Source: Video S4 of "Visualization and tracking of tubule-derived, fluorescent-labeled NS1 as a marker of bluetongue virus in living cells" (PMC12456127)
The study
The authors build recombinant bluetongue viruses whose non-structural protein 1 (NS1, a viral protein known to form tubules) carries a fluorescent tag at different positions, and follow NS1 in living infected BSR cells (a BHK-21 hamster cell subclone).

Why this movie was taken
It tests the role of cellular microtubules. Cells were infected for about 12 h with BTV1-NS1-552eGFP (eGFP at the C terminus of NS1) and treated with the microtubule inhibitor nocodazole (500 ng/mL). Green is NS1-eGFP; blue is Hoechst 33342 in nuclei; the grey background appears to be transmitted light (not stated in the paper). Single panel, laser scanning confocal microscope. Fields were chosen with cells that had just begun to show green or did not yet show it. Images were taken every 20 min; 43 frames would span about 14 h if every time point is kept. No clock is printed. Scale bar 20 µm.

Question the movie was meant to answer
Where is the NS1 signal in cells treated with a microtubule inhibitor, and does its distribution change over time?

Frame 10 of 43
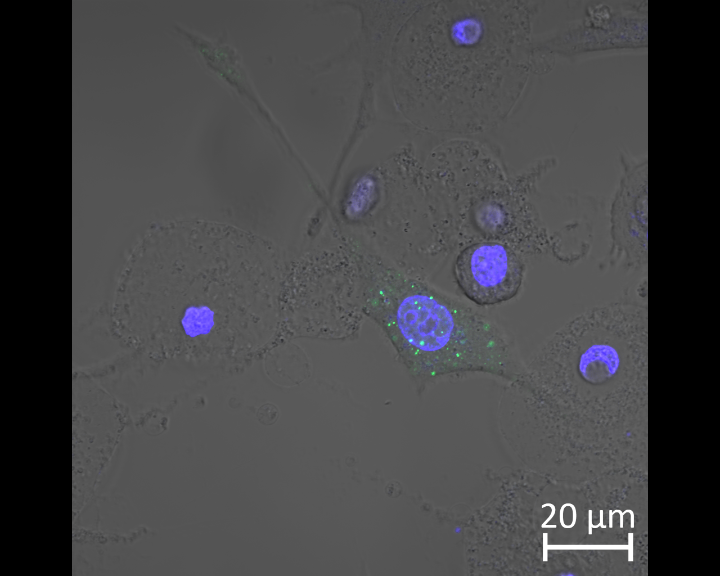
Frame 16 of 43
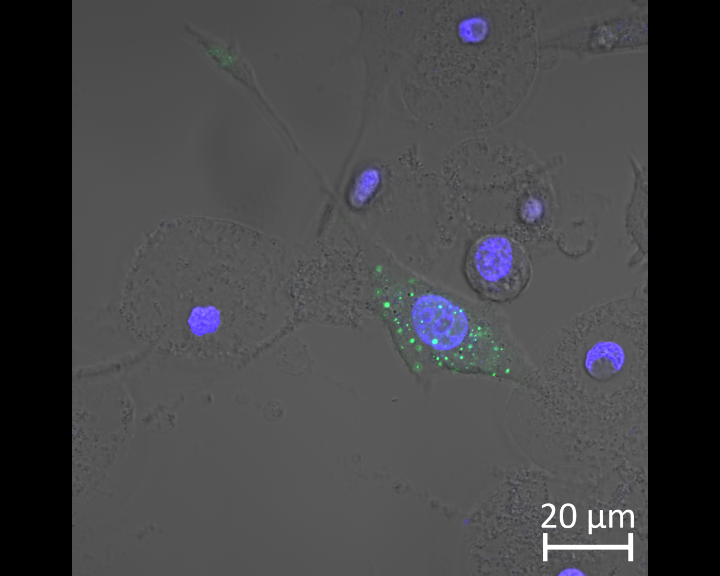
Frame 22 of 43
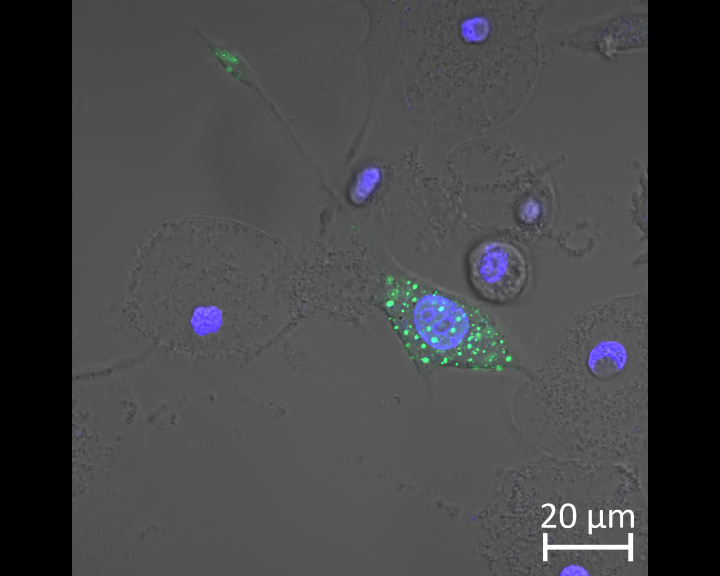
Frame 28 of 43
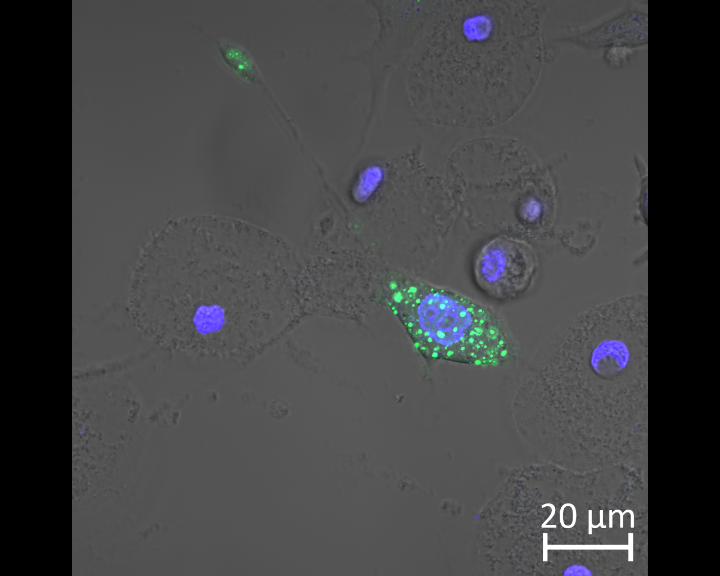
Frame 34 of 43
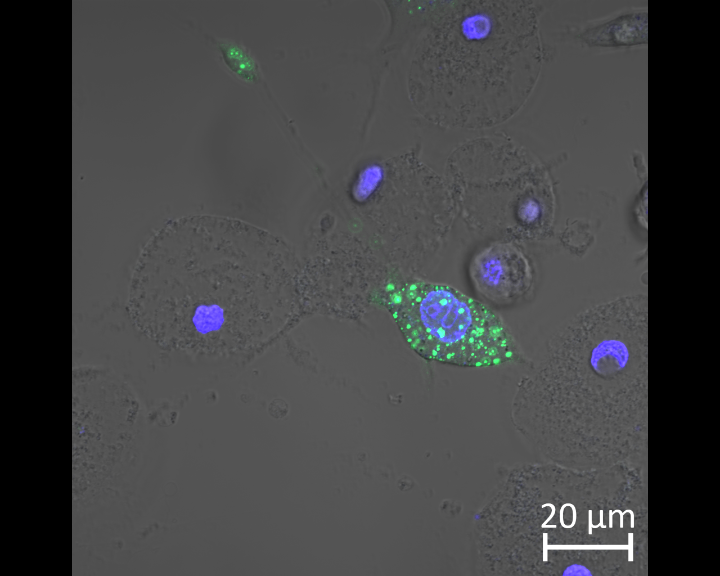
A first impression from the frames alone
A body with no visible nucleus accumulates NS1 for hours and may be translating it locally. Seen: the slender body has no Hoechst-stained nucleus in any frame. Its NS1 goes from faint specks to bright puncta (clear by frames 13-21), and it shortens and broadens. Notes record its signal rising late, while the infected cell's in-plane signal falls. Established: bluetongue virus transcribes in the cytoplasm and needs no nuclear transcription. Inference: this may be a distant extension or near-severed fragment of an infected cell that holds viral cores and ribosomes and makes NS1 locally. Delivery along the process by diffusion, compaction as the body shortens, or a nucleus outside the plane remain possible.

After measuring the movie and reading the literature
Nucleus-free cell tip keeps gaining viral protein
In one bluetongue-infected, drug-treated field, a nucleus-free swelling on a long thin cell arm gained about eleven times more tagged viral protein over ten hours while the middle of the arm showed almost none; whether the protein was made there is untested.

What cannot be tested comes first: this single-plane, display-scaled movie cannot show translation, and no cut, bleach or z-stack exists. The only clean example is one body in one movie, and none of the other three movies repeats it.

The observation itself holds. At upper left, a slender swelling at the end of a long arm carries faint NS1 specks by frames 3-6. Its green signal rises from 3,165 at frame 9 to 35,665 at frame 40, about elevenfold, with few saturated pixels. The infected cell's in-plane signal peaks at frame 32 and is 20% lower by frame 40. Blue in the body is a constant fraction of green, which is just the green display colour, so no nucleus lies in the imaged plane.

Where does the NS1 come from? A fine green strand links the infected cell to the arm's base, so that cell is the likely parent, by inference. Early puncta travel both ways along the arm but carry about 1% of the final signal. During the fastest gain the middle of the arm sits at background, while the body between puncta is brighter than both the arm and the halo beside it. The diffuse signal therefore does not slope down from cell to body, as steady supply by diffusion would require. A punctum stranded in the arm also brightens.

Several measurements go the other way. The gain slows to almost nothing by frames 37-39, while the arm remains visible to about frame 37, so a cut-off fragment was not shown. The body's diffuse level later falls towards that of the arm's base. One grey level of soluble NS1, hidden by display scaling, would be enough to feed the body. In Video S2, 4 of 4 nucleus-free-looking bodies lose signal; in S3 one piece brightens by pulling itself compact; in S1 material slides along a thread into a swelling. In the main movie, compaction is disfavoured because the green area grows and the abrupt rounding at frame 41 lowers the sum.

I put local production as the larger source at about 0.4, with diffusion and compaction at about 0.25 each, and the stronger claim of a nearly isolated tip at 0.3. The paper prints the body in Fig. 5f without comment. Translation at cytoplasmic sites is already proposed for the related reoviruses. What remains new is a time course in a single arm end. A z-stack, and photobleaching the tip before and after cutting the arm, would decide it.

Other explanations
Soluble NS1 diffusing along the process and captured by puncta: about 0.25. For: process visible to about frame 37; with an assumed D of 10 µm2/s and the measured 0.3 units/px over 120 px I estimate about 580 units per frame, against about 2,200 needed in frames 17-23, but one hidden grey level would suffice. Against: mid-process minimum, and a higher diffuse level in the body that halo does not explain sideways. Fig. 4c shows 552eGFP has the lowest diffuse background of the three eGFP viruses, but not zero.
Compaction, or material turning into the optical section: about 0.25, raised after S3. For: the body thickens; one S3 piece visibly brightens on compacting. Against: here the green area grows (700 to 1,307 px, frames 11-40) and the sharpest rounding, frame 41, lowers the sum.
Visible puncta or sliding material delivered along the arm: about 0.05. It is seen in S1 and early here, but here carries about 1%.
eGFP maturation, or a pool below the black level condensing into puncta: about 0.03; maturation is too quick for a 10 h rise (established knowledge).
A separate small cell with a hidden nucleus: about 0.02; the body is about 5 µm wide for much of the movie and shows no blue when it rounds.

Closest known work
Nearest opened: PMC12456127, the source; prints this body in Fig. 5f but neither measures nor mentions it.
PMC7916891 (opened at passages): reovirus mRNA is probably translated in or at the edge of cytoplasmic viral factories. Same idea, related virus; no nucleus-free fragments in the passages found.
PMC3479040 (opened at passages): NS1 raises bluetongue viral protein synthesis in BSR cells. Same protein and cells; nothing on place in the passages found.
PMC11125917 (search entry only): rotavirus factory coalescence and perinuclear position rely on the cytoskeleton.
Virus growth in enucleated cells is recalled from memory; my searches did not retrieve it, so it is untested.
Left as new: only a time course of NS1 gain in one nucleus-free-looking arm end under nocodazole.

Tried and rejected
Transmitted-light outline of the body: merged halo and process, unusable. Hidden nucleus by blue signal: none in plane. Puncta traffic as main source: about 1%. Halo as the cause of the body's diffuse level: sideways control near 0, so rejected for the sideways halo; axial neighbours may still add some. Automatic tracking of green pieces in all movies: it finds the known body (ratio 6.6, positive control) but many tracks in S1-S3 are pieces of cells, out-of-focus puncta or broken tracks, so only bodies checked by eye are counted; S2 tracks with ratios 1.3-1.7 that I viewed (2) were not nucleus-free bodies filling up but puncta beside or over other cells. Shared collapse at frame 41 of body and infected cell (transmitted-light change 0.65 to 1.53 and 2.78 to 5.61, neighbour 1.05 to 0.91): n=1, not used as proof. Cell-side profile values in frames 1-4 are contaminated by a neighbouring nucleus and were dropped. One blank picture and one failed script were redone.

